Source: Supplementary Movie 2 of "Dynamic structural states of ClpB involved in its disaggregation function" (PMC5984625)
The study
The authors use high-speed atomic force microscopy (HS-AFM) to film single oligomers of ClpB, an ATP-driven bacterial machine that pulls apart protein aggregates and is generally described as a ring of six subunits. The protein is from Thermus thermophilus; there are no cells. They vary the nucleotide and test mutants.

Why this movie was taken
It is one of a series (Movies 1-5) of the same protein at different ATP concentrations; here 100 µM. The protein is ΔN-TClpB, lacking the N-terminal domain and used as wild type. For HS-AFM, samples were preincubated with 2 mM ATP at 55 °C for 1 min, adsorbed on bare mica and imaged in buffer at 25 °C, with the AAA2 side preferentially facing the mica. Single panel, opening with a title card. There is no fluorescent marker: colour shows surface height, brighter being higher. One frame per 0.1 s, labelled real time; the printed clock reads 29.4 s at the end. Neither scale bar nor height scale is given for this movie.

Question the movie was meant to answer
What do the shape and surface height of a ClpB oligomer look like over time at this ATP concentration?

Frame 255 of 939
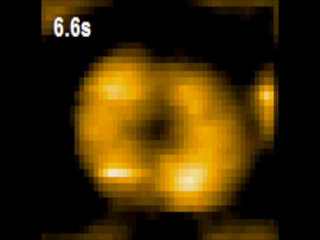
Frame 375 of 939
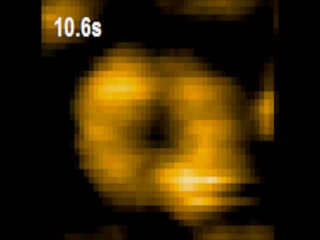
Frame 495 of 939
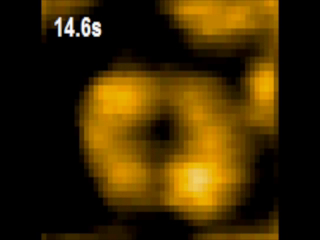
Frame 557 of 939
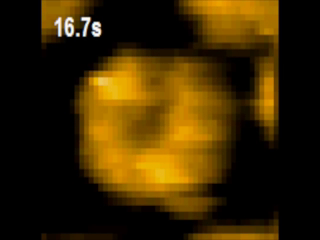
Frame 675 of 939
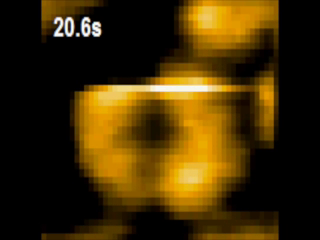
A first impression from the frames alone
Twofold pattern stays on the same subunit positions for about 25 s at 100 µM ATP, with no high point passed round the ring. Seen: from 3.7-3.8 s the same two opposite lobes are highest in nearly every readable image, and the grooves keep their places through several disturbances. Known: models of AAA+ translocation often have the spiral seam or highest subunit step round the ring with ATP turnover. Inference: turnover may be rare here, AAA1 height may be uncoupled from turnover, or mica may pin the ring. The lack of sequential motion in a working buffer is the main unexplained feature. It rests on one particle.

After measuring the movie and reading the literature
Ring's two high points stay put, as published
One filmed ring of the protein machine ClpB kept its high points at the same two opposite places for about 25 seconds in ATP, with brief interruptions, but its authors already describe this twofold shape and say that no seam clearly travels round the ring; why it stays put is untested.

The cause of what follows is untested: no closed-ring control without hydrolysis and no second support is among the movies, and only one ring was filmed at this ATP level.

ClpB is a six-subunit ring that uses ATP to pull proteins apart. A common idea is that a step or seam travels round the ring as subunits fire in turn. The first reader noticed that in this movie the two highest points stay put.

For this one ring that is true. With the ring re-centred and its height unwrapped by angle, both peaks are the top two in 186 of 257 images from 3.7 s on, one-subunit rotation fits best in 1 of 257, and the profile still correlates at 0.88 after 20 s. Artificial 60° turns of the whole pattern were recovered as well as the original; half-turns or very fast steps would escape.

The pattern is less clean than first described. It builds up from 0.7 s instead of starting sharply at 3.7 s, the upper-left peak is often missed and weakens late, and near 26.8 s the ring is near-round for about one image before both peaks are back in place.

The best account is the authors' distorted closed state, long-lived when ATP is scarce. Two findings count against it as a full answer. A leading high point also keeps its place at 3 mM ATP, which suggests pinning or a fixed property of a ring. And bulk rates predict about five shape cycles and seven ATP in this time; one or two interruptions were seen, with probability 0.045 to 0.13 for cycles. At 10 and 500 µM positions do change, so peaks are not always fixed, but I did not separate subunit change from rotation of the whole ring.

The source paper already has the finding. It names the form, cites Movies 1 and 2 for its frequency at low ATP, and states that no clear rotary shift of a seam was seen, suggesting random action. One trace in Supplementary Fig. 12 looks like this molecule, by eye only. A referee objected that sequential action cannot be excluded. By the same method, Abo1, a related ring, also shows no order, though its active position changes.

What is left is a measured angle trace for one ring, and a hint that peaks return to the same places after a round image. That hint is one event in which one peak may never have gone.

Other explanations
1. Mica, neighbour contact or other pinning (about 30% as a contributor). For: lobes are at the same places after 26.8 s; fixed leading sector also at 3 mM; 20 mM KCl was chosen for mica binding. Against: positions change at 10 and 500 µM (though whole-ring rotation was not excluded), and the authors argue surface effects are negligible from ATP dependence. Not excluded.
2. Inactive or damaged ring (about 15%). For: few cycles. Against: it entered this form during the movie and was briefly near-round. Not excluded.
3. Turnover not reported by AAA1 height (about 20%). For: the low counts above. Against: the paper infers 1-2 ATP per shape cycle. Untested.
4. Tip shape, tilt or scan-line artefact (about 5%). Against: different pattern at 0-0.7 s and near-round image at 26.8 s with the same tip; tilt gives one maximum, not two opposite ones.
5. Repeated frames: excluded; video duplicates removed, distinct AFM images differ.
6. Missed motion: whole-pattern 60° steps lasting several images would be seen (synthetic test). 180° swaps, steps faster than 0.1 s and partial regrouping of one half were not tested.
(Rivals overlap, so figures do not sum to 100%.)

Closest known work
PMC5984625 (opened): the source; same form, same absence of rotary shift, probable trace of this molecule. Left over: only the angle-against-time measurement of one ring.
PMC6917787 (opened, passages): HS-AFM of Abo1, another AAA+ ring; single-subunit drops occur at random positions without ordered sequence, no substrate (opening 1.5/s, closing 0.99/s). Same lack of order; there positions change, here they stay.
PMC8376356 (opened, passages): 3D models from these ClpB images, including half-spiral as a dimer of trimers; no position-time analysis in passages read.
PMC13640644 (opened, abstract only): Hsp104, biased stochastic transitions, not a rigid rotary sequence; with substrate.
PMC6546751, PMC6593972 (not opened, search abstracts): substrate-bound or activated ClpB by cryo-EM.
PMC6626010 (opened): correction of authorship only.

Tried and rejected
Three centring methods failed and were discarded: thresholding jumped when neighbours touched, a template fit locked to the search edge, a mean-shift centre drifted. A distance-transform centre was used (SD under 2 px in the main movie, 2-7 px in the others, which are therefore qualitative). Not run: step test in other movies, overlay on the published trace, separation of ring rotation from subunit change at 10 and 500 µM, pinning control. Movies 6-9 not opened. Withdrawn from the first version: 'not a significant outlier', 'mostly round' at 3 mM as more than an impression by eye (median SD 43-106 there), and the use of 3.7 s as a sharp start.

